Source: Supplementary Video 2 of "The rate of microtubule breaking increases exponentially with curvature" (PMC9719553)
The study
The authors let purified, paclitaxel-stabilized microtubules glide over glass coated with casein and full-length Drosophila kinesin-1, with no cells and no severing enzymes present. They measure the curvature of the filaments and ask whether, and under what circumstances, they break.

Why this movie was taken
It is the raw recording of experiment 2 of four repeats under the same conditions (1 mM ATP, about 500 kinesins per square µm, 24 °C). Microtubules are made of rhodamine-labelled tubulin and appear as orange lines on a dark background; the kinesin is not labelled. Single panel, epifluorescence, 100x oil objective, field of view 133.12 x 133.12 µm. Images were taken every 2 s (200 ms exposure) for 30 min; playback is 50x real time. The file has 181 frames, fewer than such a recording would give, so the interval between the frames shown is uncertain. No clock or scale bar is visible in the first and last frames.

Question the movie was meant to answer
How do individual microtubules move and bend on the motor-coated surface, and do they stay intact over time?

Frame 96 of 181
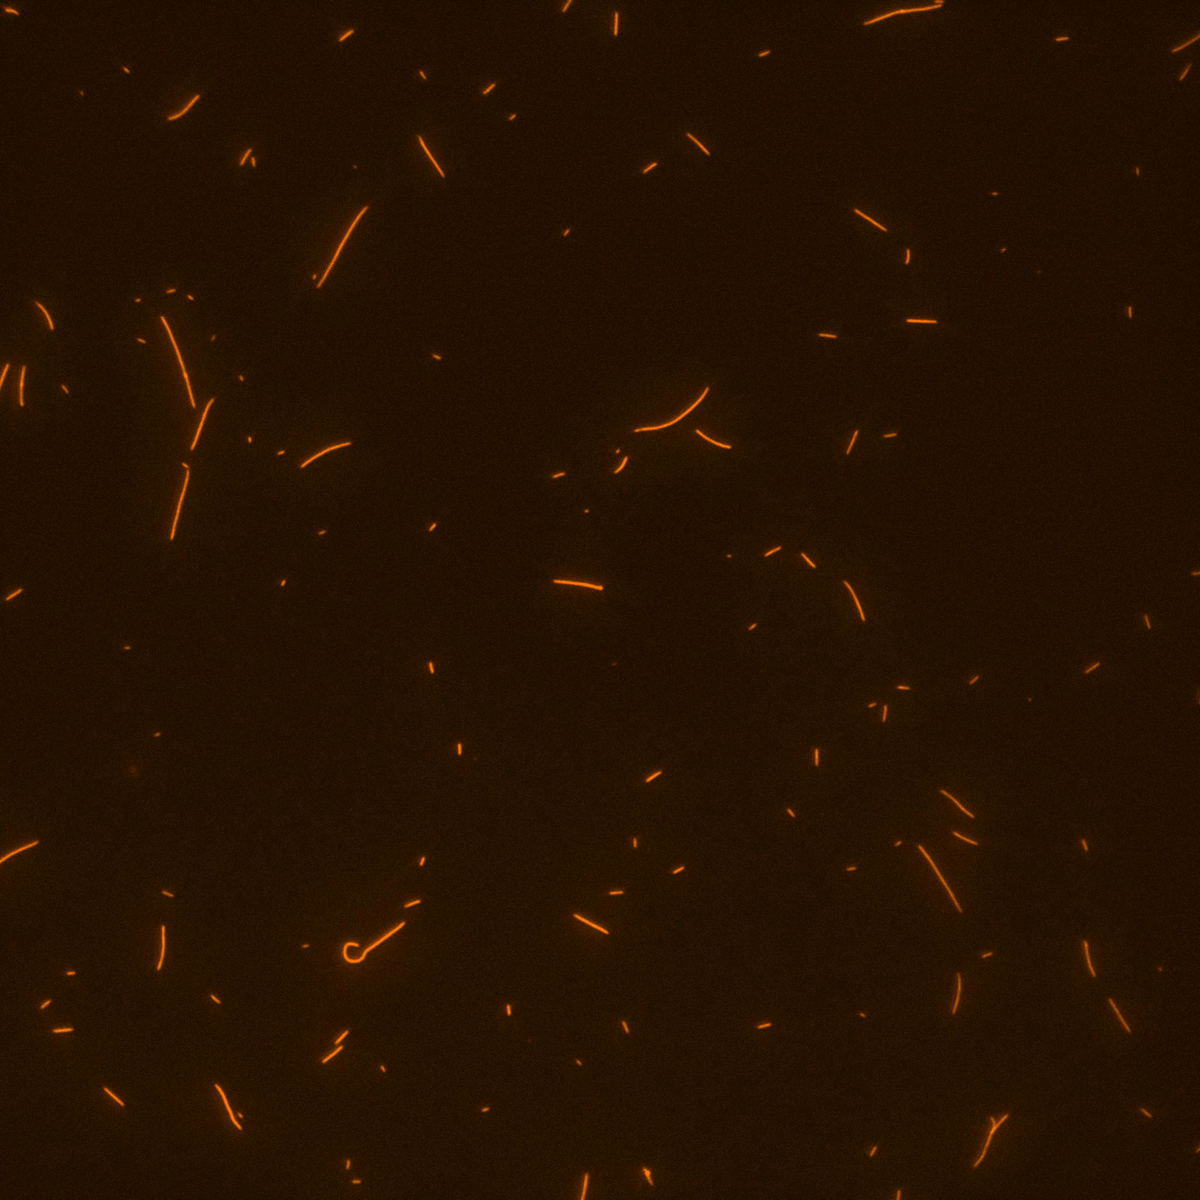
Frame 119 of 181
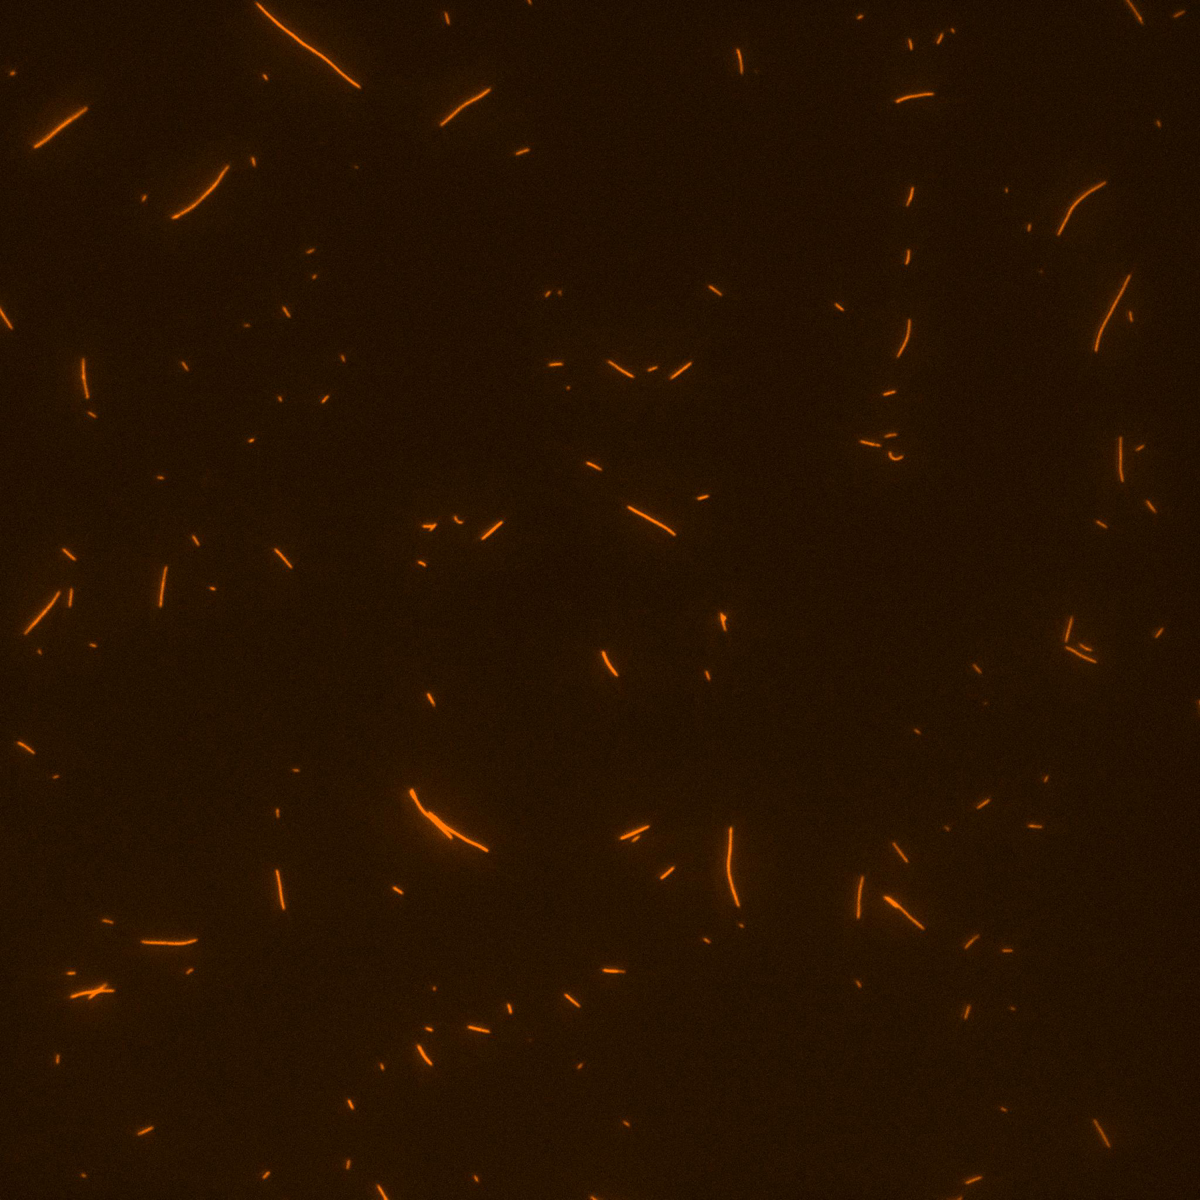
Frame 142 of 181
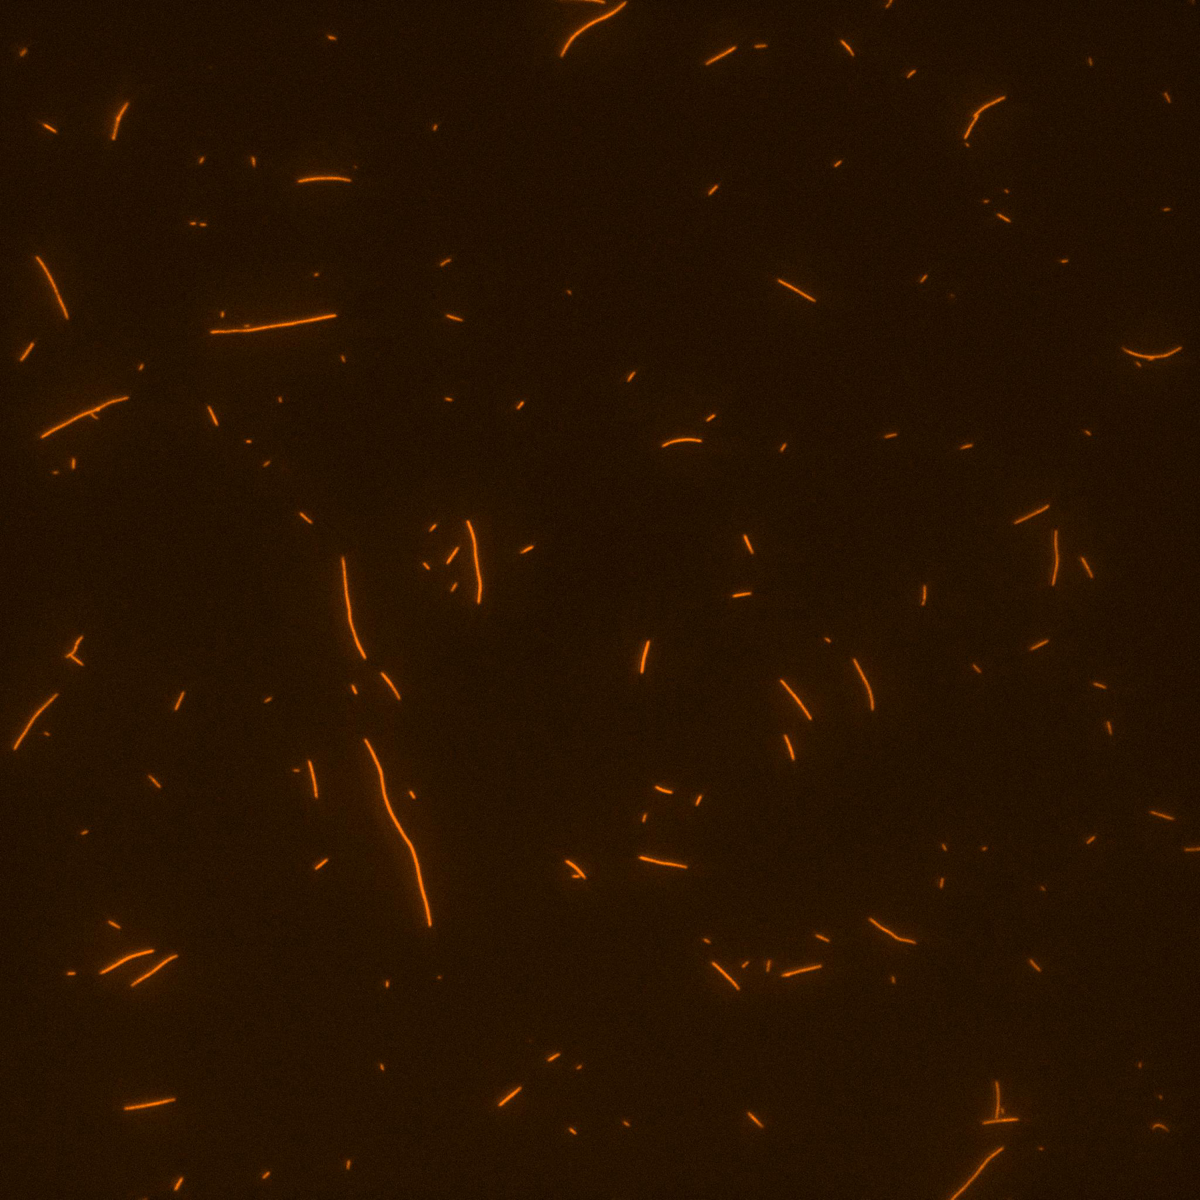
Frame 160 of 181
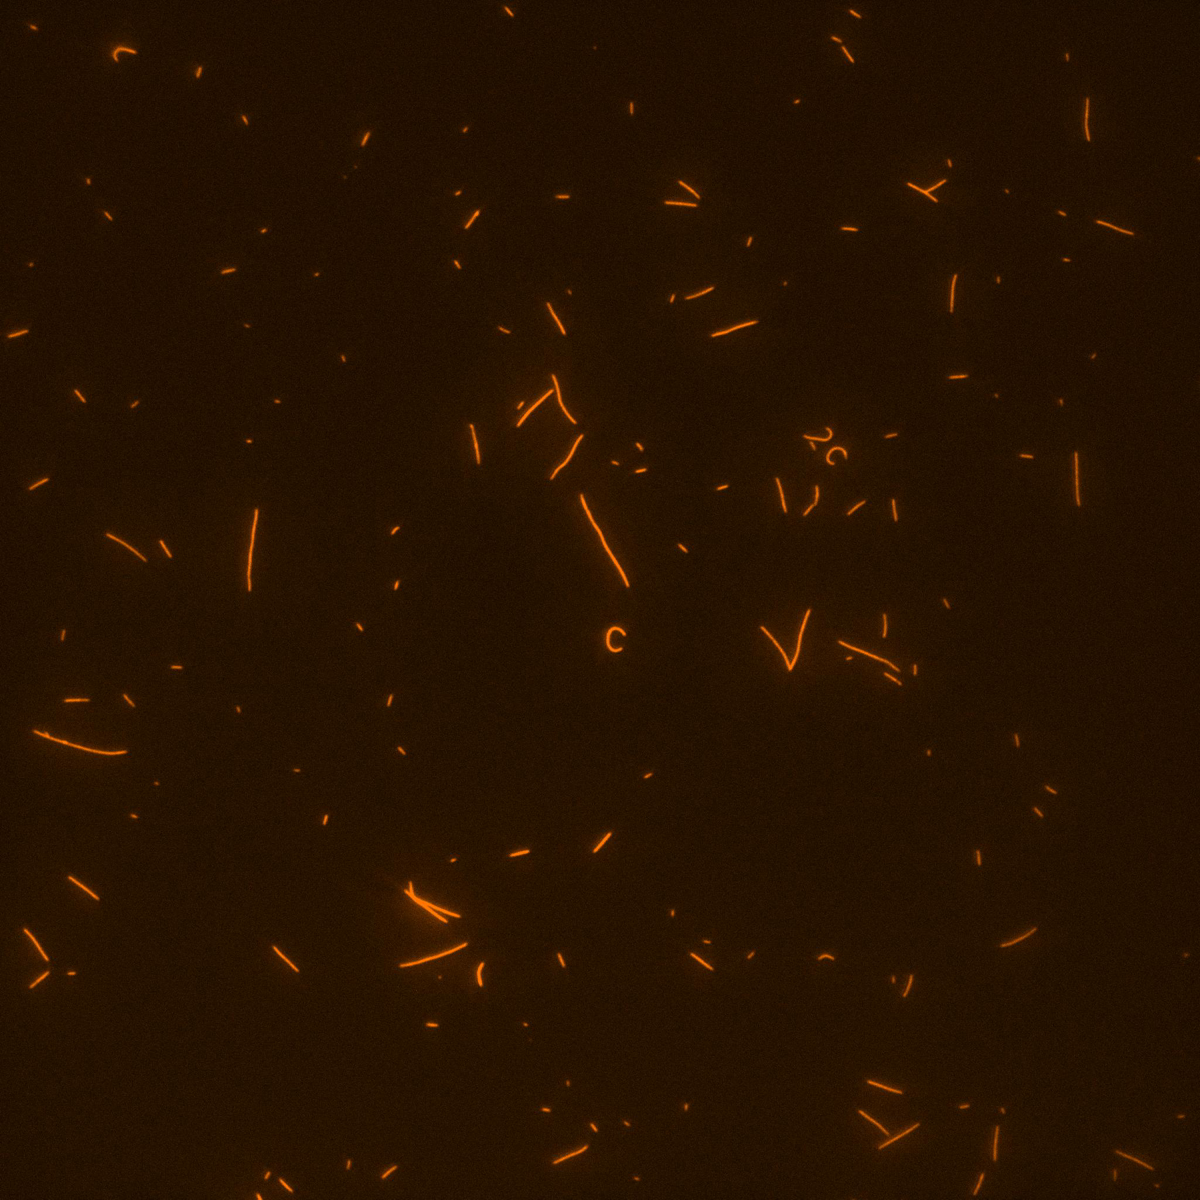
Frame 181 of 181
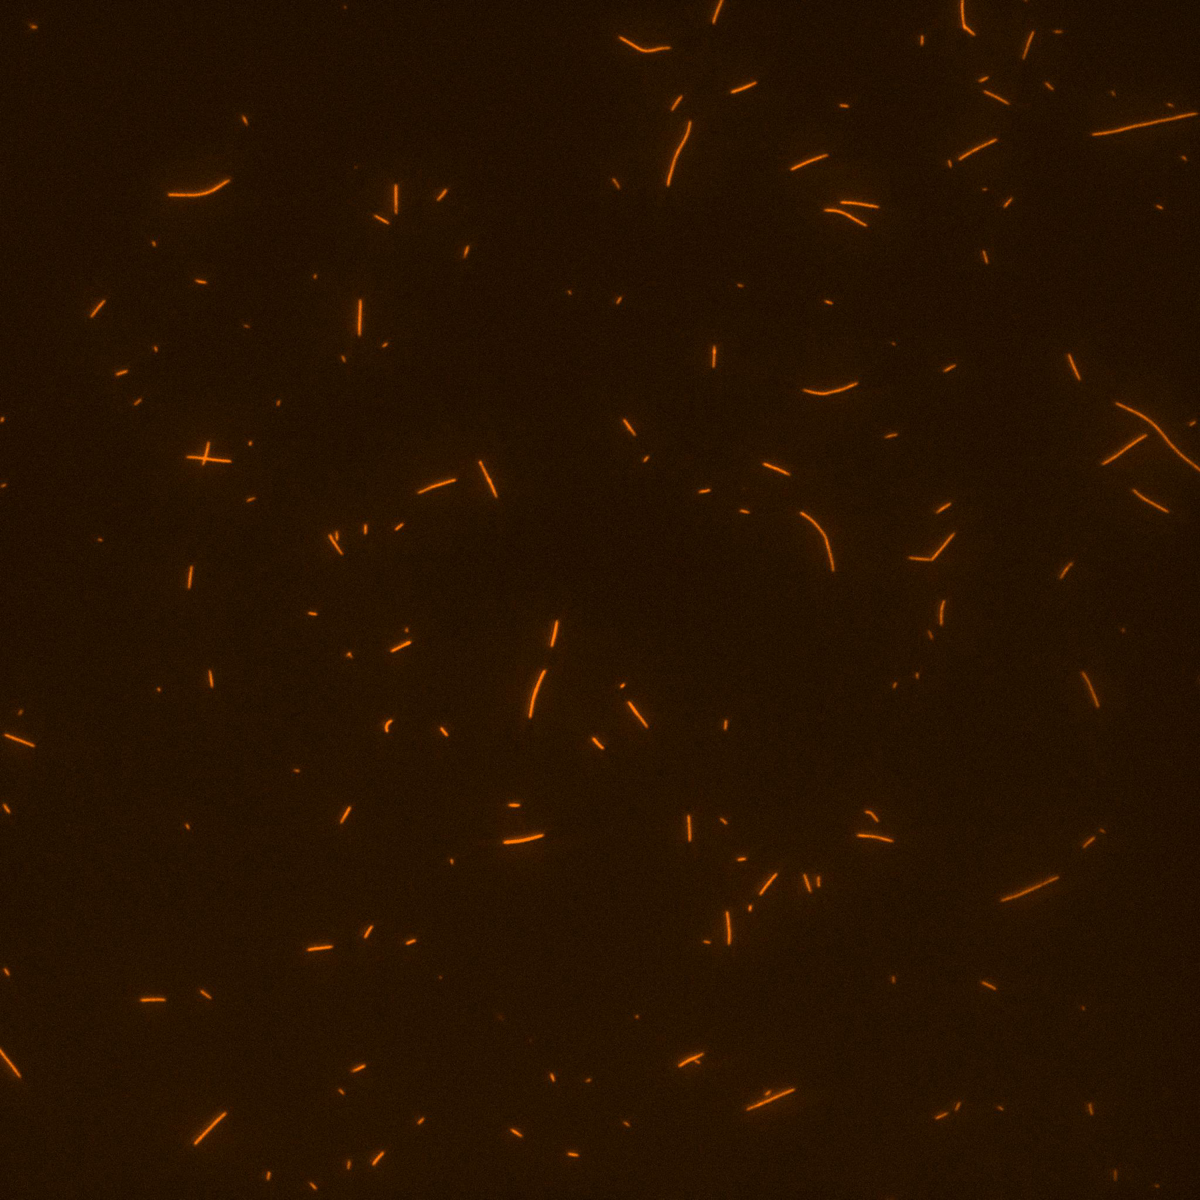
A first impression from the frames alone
Tight rings and hooks seem to become commoner late in the run. Seen in the sampled frames: from 103 to 142 I recognise one clear small ring (frame 129), but every sampled frame from 145 to 175 has at least one ring, hook or tight S, often several. Leaving out the long-lived central coil, there are still the pair right of centre (145), a second ring (150), a pair in the upper right (160), an S and a hook in the upper left (165) and an upper ring (170 to 175). My notes treat coils one by one and do not raise this trend. Known: speed per frame was still about 9 µm around frame 142, so general motor failure is a poor explanation. Inference: inactive motors or stuck fragments may accumulate and catch tips, or used lattices may soften. The count is by eye and small.

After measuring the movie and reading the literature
Late curled microtubules: mostly three stuck coils
In one of four recordings tightly curled microtubules are more often visible near the end, largely because three of them stay curled in place for a minute or more; the other three taken together show no late rise, and gliding speed and the bending of free filaments give no clear sign of wear.

The first reader saw rings and hooks become commoner near the end of a gliding recording and suggested dead motors or softened filaments.

First, what speaks against a general trend. I traced filaments in all four repeats. Counted per filament length, 68 of 350 new curls begin after frame 144, against 64.5 expected, and in the three other repeats 41 of 260 against 47.0.

In this movie the visible rise is real. Contour bent tighter than 1.5 µm goes from 0.6-1.9% to about 3%, and 92% of late frames hold a strict curl against 33-56% before. But the earlier frames used for comparison fell in a quiet stretch; curls were frequent around frames 60-98. Three coils that stay in place for 7-21 detections carry much of the excess. Without them the late density is 3.1 per mm, against 3.4 in frames 73-108, while 65% of late frames still hold a curl. This comes close to the reader's own refutation, with three coils rather than one or two.

Whether new curls also begin more often is unsettled. In this movie 27 of 90 begin late: p=0.011 per length, 0.11 per microtubule, 0.001 per length of filaments over 4 µm. Merging repeated curling nearby gives 0.09-0.16, 0.38-0.49 and 0.024-0.054. Experiment 4 is also nominally raised on the last measure (p=0.02-0.05), although it peaks before the end; experiments 1 and 3 are not. Events cluster in time, so these p values are too small.

The suggested causes are not supported. Gliding is not slower late in any of the four movies. Free filaments do not bend more late in three of four; experiment 3 bends slightly more, without more curls. The three coils are as bright as, or nearly as bright as, straight neighbours (0.90-1.00), unlike the half-bright protofilament rings of PMC5175155. Curls return to the same sites above chance only in experiment 4.

The paper explains such curls as pinned, spiralling tips and shows them in Fig. 1d and Supplementary Fig. 1. Its curves are pooled over time, and its early/late test concerns breaking. Its data file with pinning frames could settle the trend, but I could not open it.

My conclusion (inference, about 65%) is ordinary pinning with a few long dwells in one flow cell. The anchor is not visible, so pinning and its cause are untested here. With one frame per about 10 s, brief pinning is missed.

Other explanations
1. Build-up of inactive motors or stuck fragments in some flow cells (about 20% as a contributor). For: long-filament onset rate in experiments 2 and 4; in experiment 4 curls recur at the same sites above chance (35 pairs against 21.1±4.6). Against: no site reuse in this movie (8 against 7.5±2.7), nor in experiments 1 and 3; late onsets in experiment 1 fall well below expectation on all four measures. Build-up over time itself is untested.
2. Softening of used lattices (about 4%). Median |curvature| of free filaments early to late: this movie 0.079 to 0.074, experiment 1 0.079 to 0.077, experiment 4 0.077 to 0.073 (no softening); experiment 3 0.080 to 0.082 with the 95th percentile 0.310 to 0.345, a small change for softening, in a movie without more late curls. This is shape, not a stiffness measurement.
3. Split protofilament bundles (about 5% for the three coils). Known bundles have 50±14% of parent intensity; the three coils have 1.00, 0.97 and 0.90 of nearby straight filaments. The early short curl (64-82) has 0.74, so it may be a partial lattice.
4. Loss of ATP or motor failure. Speed is not lower late in 4 of 4 movies, so it is not a main cause.
5. Detection artefact. Unlikely for the rings, which were inspected; linking choices do change the onset p values.

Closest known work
Nearest: PMC9719553 (source, opened): same movie and same curls, explained as pinning. Left as new: only the timing, one flow cell with a late excess, which does not repeat by total length.
PMC5175155 (opened, passages): rotating rings of split protofilament bundles, and pinned microtubules ascribed to inactive kinesin; its rings are sub-micron and about half as bright.
PMC12056559 (opened, passages): simulated pinned filaments spiral or beat, citing defects or inactive motors as pins; no comparable 30 min trend in those passages.
PMC8866476 and PMC3108588: search openings only, no such trend there. Ziebert 2015 and Liu 2011 on circling microtubules: seen only as references.

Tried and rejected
A first intensity skeleton missed bright rings and was replaced. Onsets were normalised four ways because mean filament length falls from 3.8 to 2.9 µm: the sign of the pooled result depends on it (68 against 64.5 per length, 84.2 per microtubule, 58.5 per filament >=4 µm, 54.9 per length of such filaments). Scan test over 37-frame windows in this movie: p=0.048, 0.18, 0.006, 0.001; significant clusters also occur mid-run in experiments 1 and 4 and, per microtubule only, in experiment 3. My first draft said no other repeat showed a late rise; per length of long filaments experiment 4 does, and this is now corrected.

